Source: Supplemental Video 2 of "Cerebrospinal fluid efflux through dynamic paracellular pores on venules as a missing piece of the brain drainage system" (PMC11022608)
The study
The authors inject fluorescent tracers into the CSF of anaesthetised mice and image the cortex live through a closed cranial window (dura intact, glass coverslip), to study how CSF and interstitial fluid solutes leave the brain. They use healthy wild-type mice and an Alzheimer's disease model.

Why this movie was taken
It is part of the basic description of tracer movement in healthy wild-type C57BL/6 mice. FD4 (4 kDa FITC-dextran, green) was infused into the cisterna magna and reports CSF. Only a single green view is shown, with no separate blood label; the overlaid text refers to venule blood, but no individual vessel is labelled in the frames shown. The imaging is probably CCD camera mode, within about 100 µm below the pia; this is not stated for this file. Scale bar 100 µm. Frame interval and time after injection are not given. Overlaid text in some frames is the authors' interpretation.

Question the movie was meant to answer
Where is the CSF tracer relative to the blood vessels, and does its distribution or movement change over time?

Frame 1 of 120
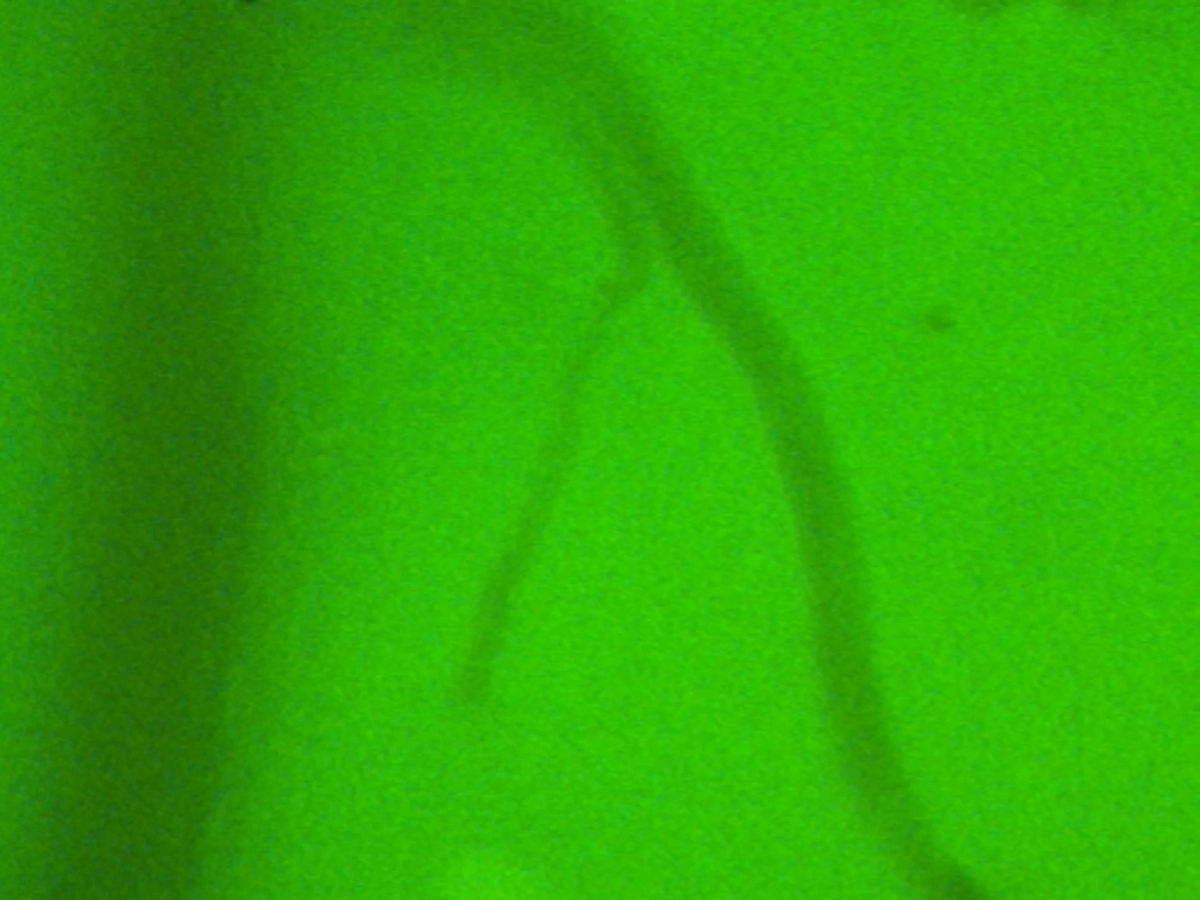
The mouse cortex is seen here through intact dura, with pial vessels running over its surface in CSF-filled subarachnoid space. Below the pia, astrocyte endfeet wrap the vessels that penetrate the tissue, and neurons and glia sit in narrow, fluid-filled extracellular space. In other work, CSF tracers enter partly along perivascular spaces, mix with interstitial fluid and leave by routes that are still debated, including perivenous, meningeal lymphatic and direct venous ones. FD4, at 4 kDa, is small enough to move through extracellular space, while a tight endothelium normally restricts its passage into blood. The experiment asks whether FD4 stays outside the vessels or its distribution relative to blood changes.

At the start, FD4 has already reached this region and fills the areas between vessels almost evenly, so its first arrival is not captured. The vessels stand out as darker columns: a broad trunk, a narrower vessel that appears to join it, and a fine branch that fades out, probably where it dives into or rises from the cortex. Where the branch reaches this tributary, a narrow dark band continues alongside it toward the trunk, with a slightly lighter strip between. Their blood therefore probably carries less FD4 than its surroundings, although haemoglobin absorption would also darken them. No distinct perivascular sleeve is resolved. The trunk and its tributary are plausibly venous, but one still frame shows neither flow direction nor vessel type.

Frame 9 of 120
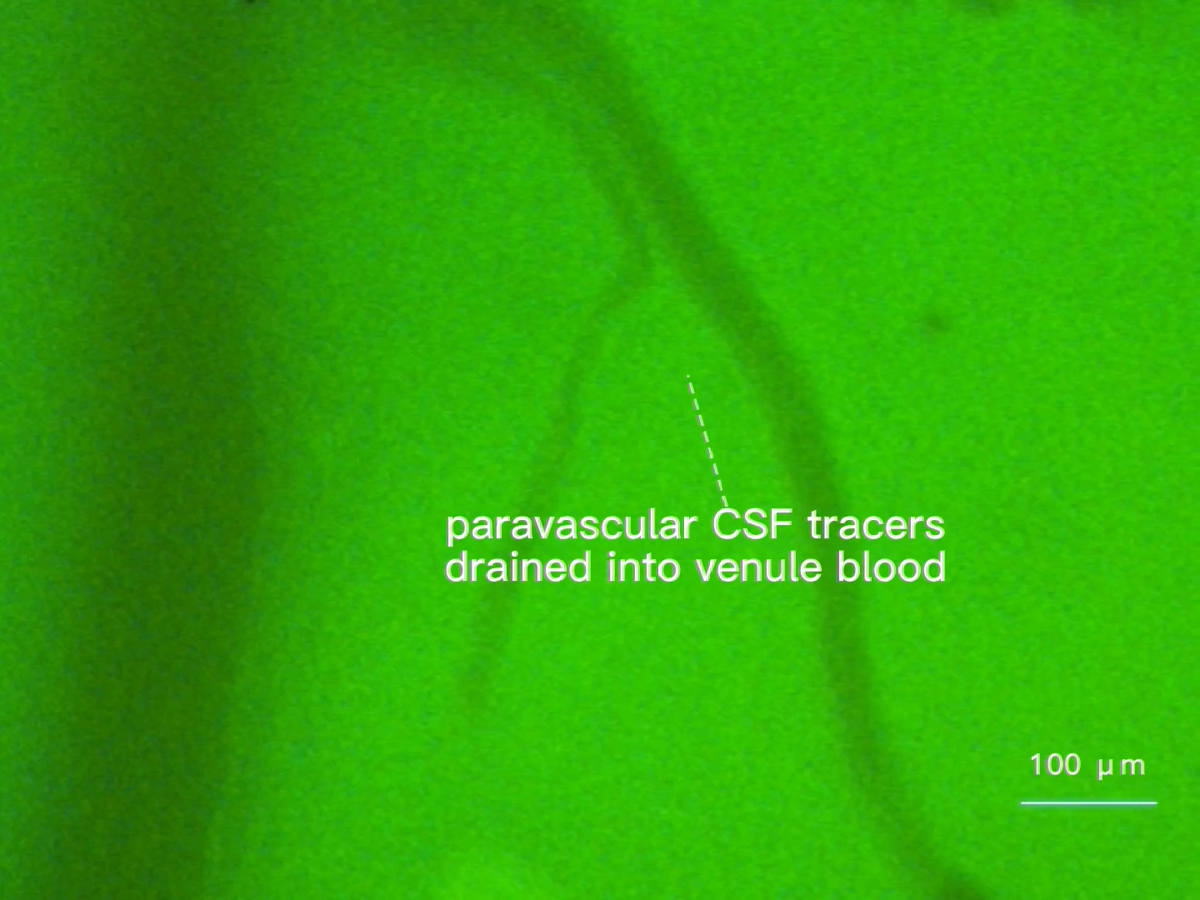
FD4 remains high in the tissue and subarachnoid space between the vessels and shows no visible front, gradient or clearance. For most of the interval the same image is held, so that stability says nothing about flow.

In the latest frame, the first new image, the red cells in the fine branch are probably distributed differently. Its upper half is a little darker and more continuous to the fork, while its far end is paler. The band beside the tributary is about as dark as before, and the lighter strip between them is somewhat easier to see. If real, the strip could be FD4-bearing blood running beside FD4-poor blood, because streams joining in small venules mix slowly under laminar flow. A slight shift in focus or tissue position could also sharpen it, and a single new image cannot separate these.

The authors' label says that paravascular tracer drains into venule blood, but no FD4 is seen crossing a vessel wall here. Moving, tracer-rich streams inside the vessel would strengthen that reading, though their source would still need tracing.

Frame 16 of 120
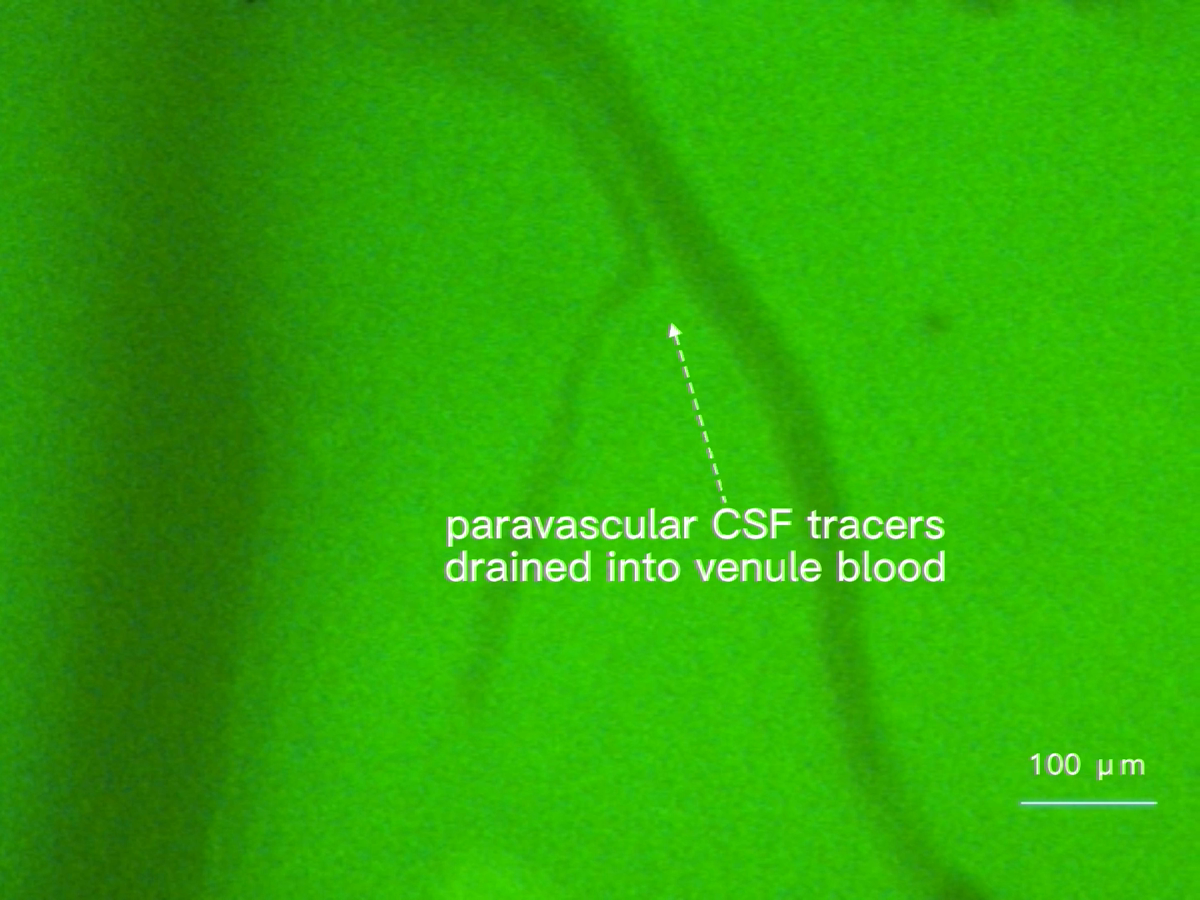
FD4 and the vessels keep the same distribution throughout this interval because one camera image is held while the authors' arrow is drawn. The fine branch, its junction with the tributary and the lighter strip there all stay in place, with no flicker from passing red cells, so the strip's persistence is not independent evidence of a stable stream. So far the file has shown only two moments of this circulation, each for about eight frames.

The arrow points to the FD4-filled tissue in the fork between the branch and the tributary. The lighter strip continues from this fork toward the trunk. The authors' reading is that paravascular FD4 enters the venule here and is carried along as a pale stream. A simpler possibility is that the strip is extravascular FD4 in a narrowing gap between two vessels that run side by side before they merge. Without a blood label or visible flow, the position of the venule wall cannot be settled.

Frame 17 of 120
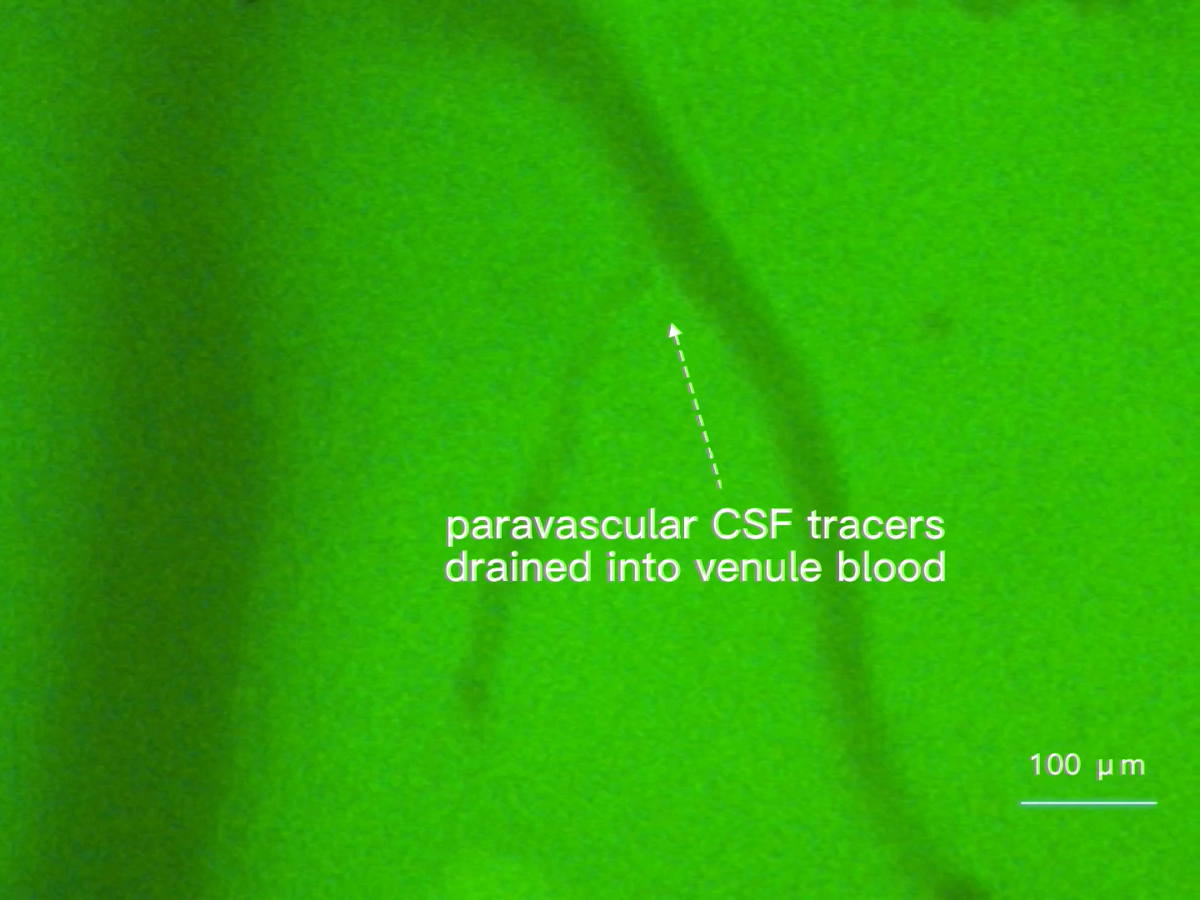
The fine branch and its outflow have changed in a new image, probably because the blood inside them was replaced. The narrow dark band that ran from the branch alongside the tributary is almost gone: it has lost more than half its contrast, and the tributary appears as a single dark column. The short segment at the fork and the upper branch have faded too, while the far end is darker.

A vessel is unlikely to vanish and leave its neighbour intact, so the lost band was more likely a stream of red cells from the branch, seen by its contrast. Its loss fits FD4-rich plasma filling that path, as the authors propose. It also fits a gap in red cells that lets fluorescence from surrounding tissue show through. A local focus shift remains possible, though the neighbouring tributary keeps its place and contrast. The time since the previous image is unknown, so the speed of the change is too.

The extravascular-gap reading is weaker but not excluded. No FD4 is seen crossing the wall.

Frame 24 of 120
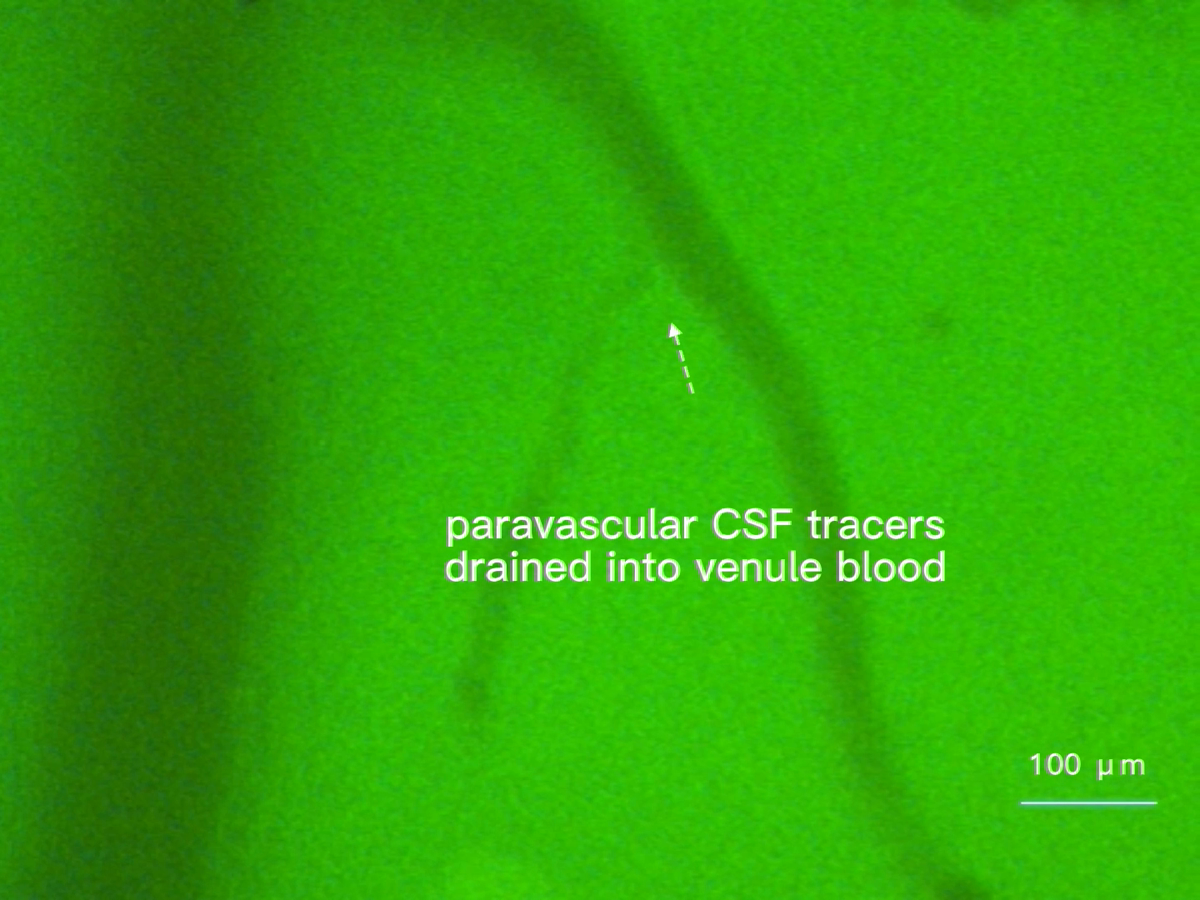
FD4 and the blood columns show nothing new, because the image in which the dark band was lost is simply held while the authors' arrow is withdrawn. FD4 still fills the space between vessels evenly, the tributary remains a single dark column, and the fine branch stays faint near the junction and darker at its far end. No tracer front, passing red-cell gap or crossing of a vessel wall appears.

The missing band is therefore one blood state recorded once. It could be a gap in red cells that passed in a fraction of a second or a state lasting much longer, and a refocus between images cannot be ruled out. FD4-rich plasma in the branch remains possible but unproven.

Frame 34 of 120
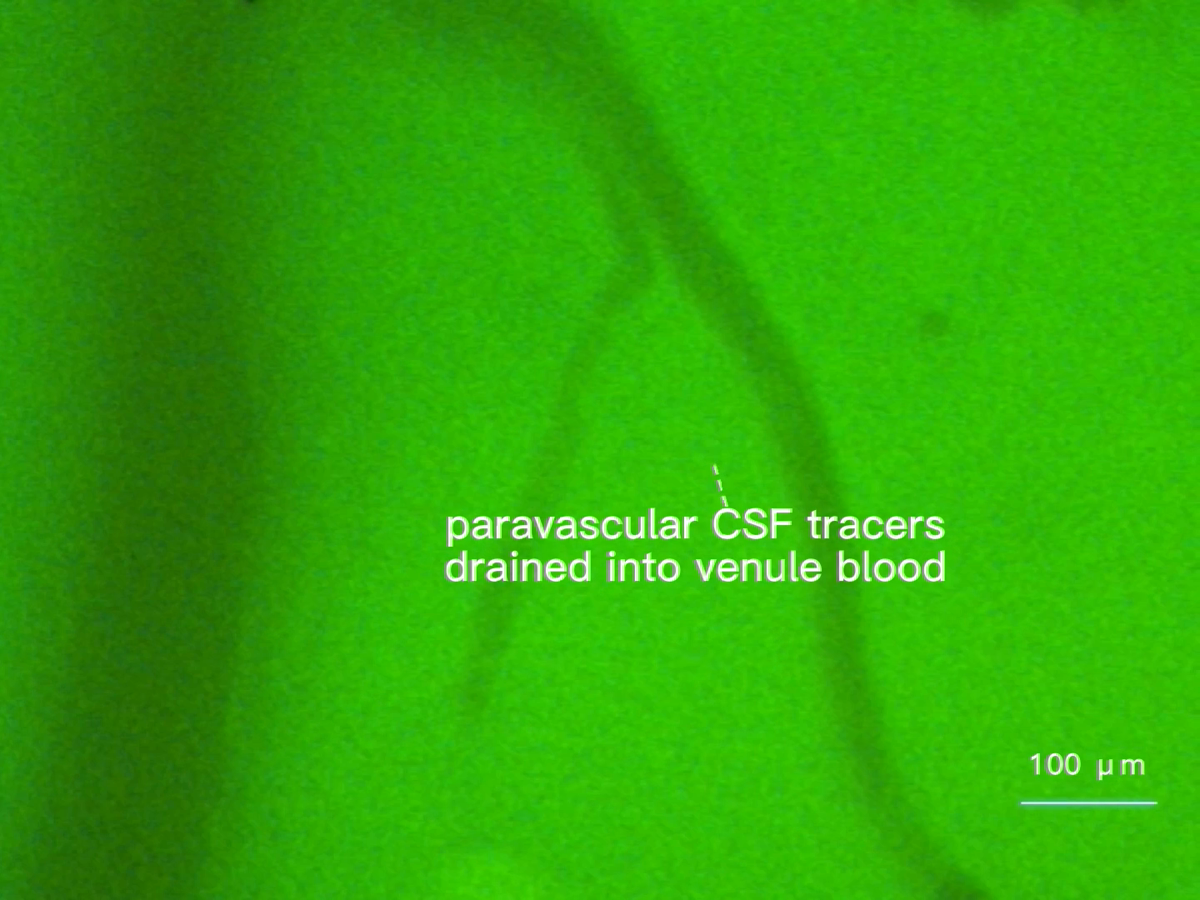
Red-cell-rich blood has probably returned to the fine branch. In the very next image after the last view, the segment at the fork is dark again, and the narrow band beside the tributary reappears along its old path. Both remain in the following image at the end of the interval, with the lighter strip between them, though the strip's trunkward part is fainter there.

Because branch and band were lost and restored together, the band probably carries blood from the branch. Its earlier loss therefore looks like a temporary plasma-rich, red-cell-poor interval rather than lasting filling with FD4. The strip may be a similar layer: where venules merge, cell-poor plasma along their facing walls can join between the red-cell streams. Streams lie side by side like this downstream of a junction, so this reading would imply flow toward the trunk, as expected in a venule. The strip's brightness could come from FD4 in that plasma, as the authors propose, or from tissue fluorescence less absorbed by haemoglobin. A narrow extravascular gap or reversible focus shift also remains possible.

FD4 outside the vessels shows no clear loss, and none is seen crossing a wall.

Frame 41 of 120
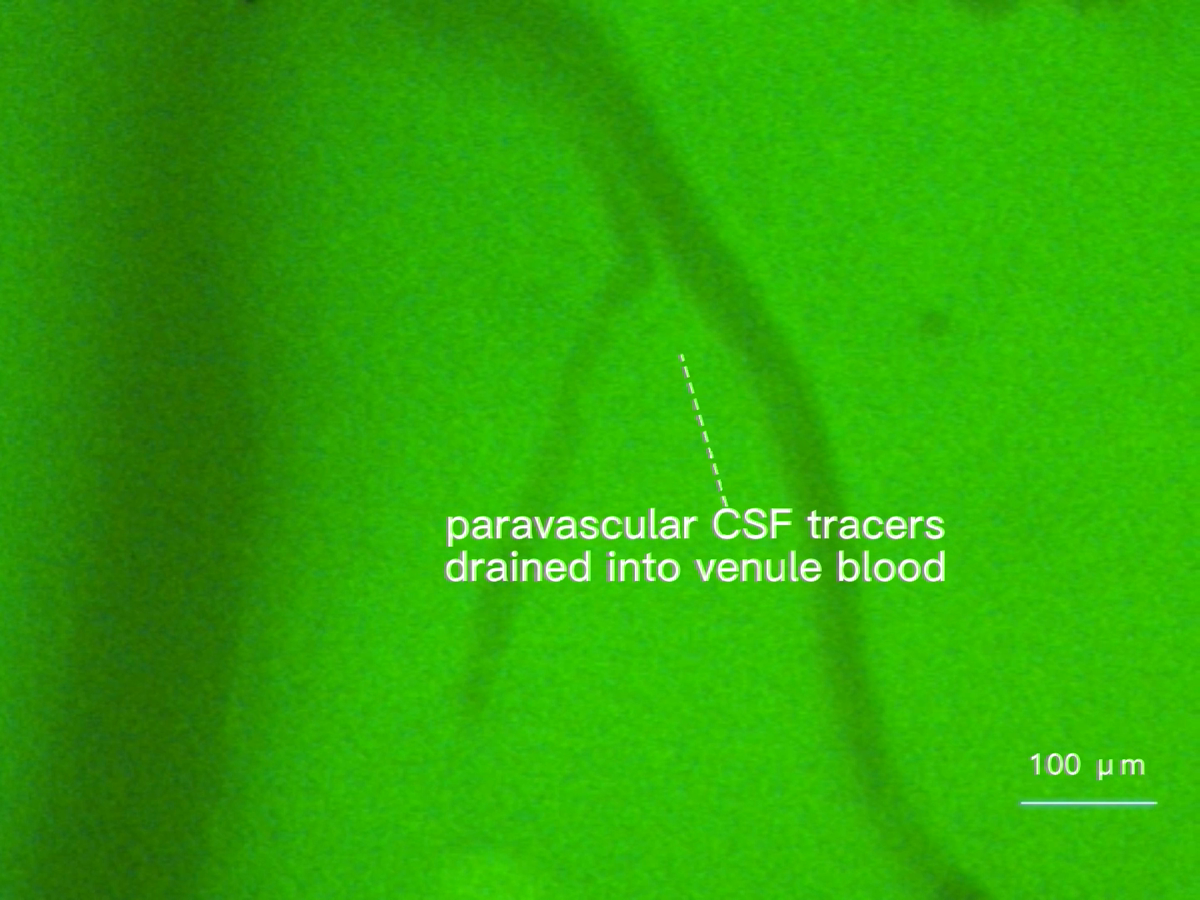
The fine branch and the band beside the tributary stay dark, so red-cell-rich blood fills both in this image, with the lighter strip between them and FD4 evenly high in the surrounding tissue. No tracer front or passing red-cell gap appears, and no FD4 is seen crossing a wall. The authors are again drawing their pointer into the fork over one held image, so this steadiness cannot show stable flow.

The pointer's tip still lies in FD4-filled tissue between the vessels. It marks the paravascular source the authors propose, but FD4 there would also be expected if the tracer simply stayed in extracellular space.

The annotation repeats, but the tissue images do not: none shown so far matches an earlier one. The branch's loss and return are therefore separate recordings of the vessel, not a replay. Without a clock, how long each blood state lasted remains unknown.

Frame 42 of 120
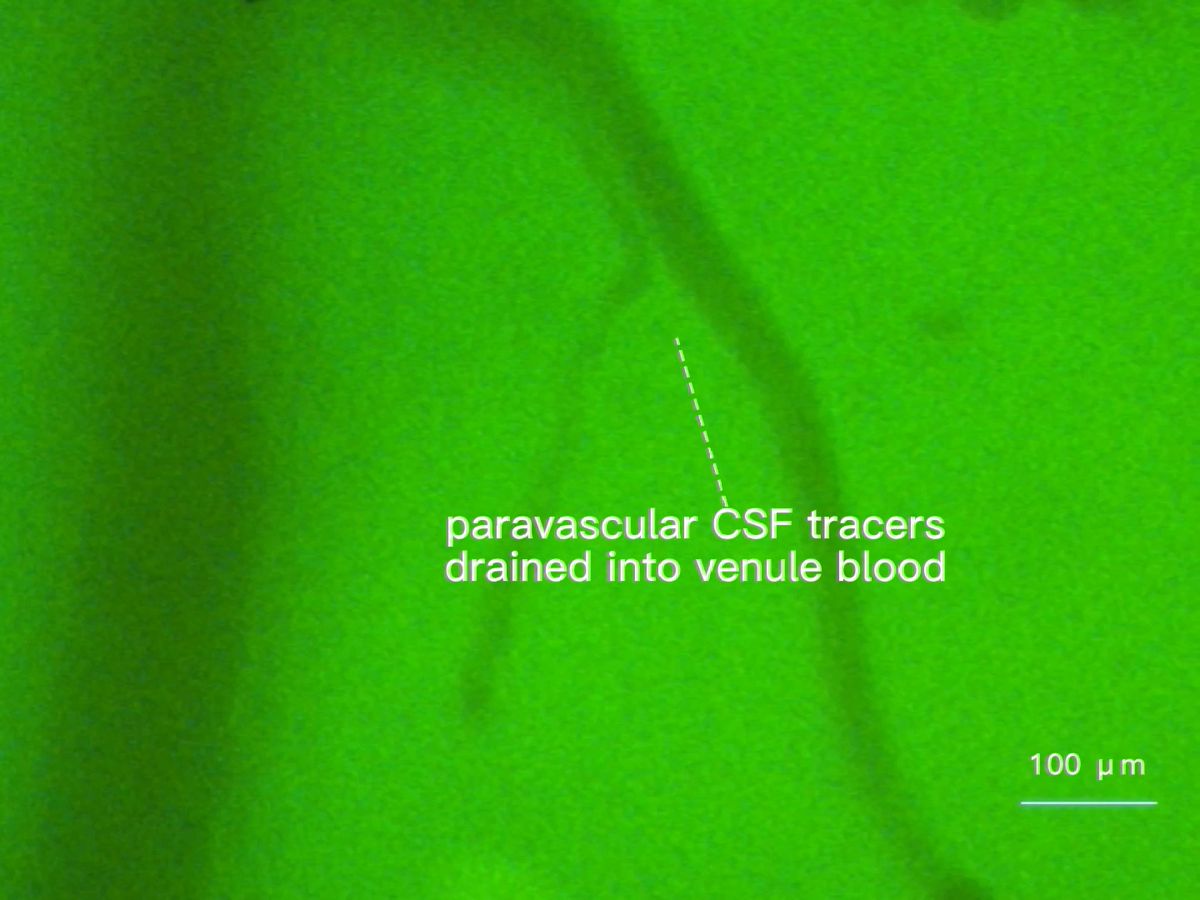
The fine branch has probably partly lost its red cells again. Its middle is now a thin, faint thread between a short dark segment at the fork and a darker far end, a patchy pattern that fits uneven red-cell filling in a small vessel with cell-poor plasma between. The band beside the tributary is paler and the lighter strip less distinct, so branch and outflow weaken together, as they did before.

This time, however, the tissue also seems to have moved: the tributary and trunk sit slightly differently, and the small isolated dark spot is smeared and fainter. Pulsation or breathing, with a focus change, could therefore account for part of the fading.

The plasma gap might hold FD4, as the authors' label implies, or simply let fluorescence from surrounding tissue through. Extravascular FD4 shows no local loss at the fork and none is seen crossing a wall. The view is no longer held, but one step gives no flow direction.

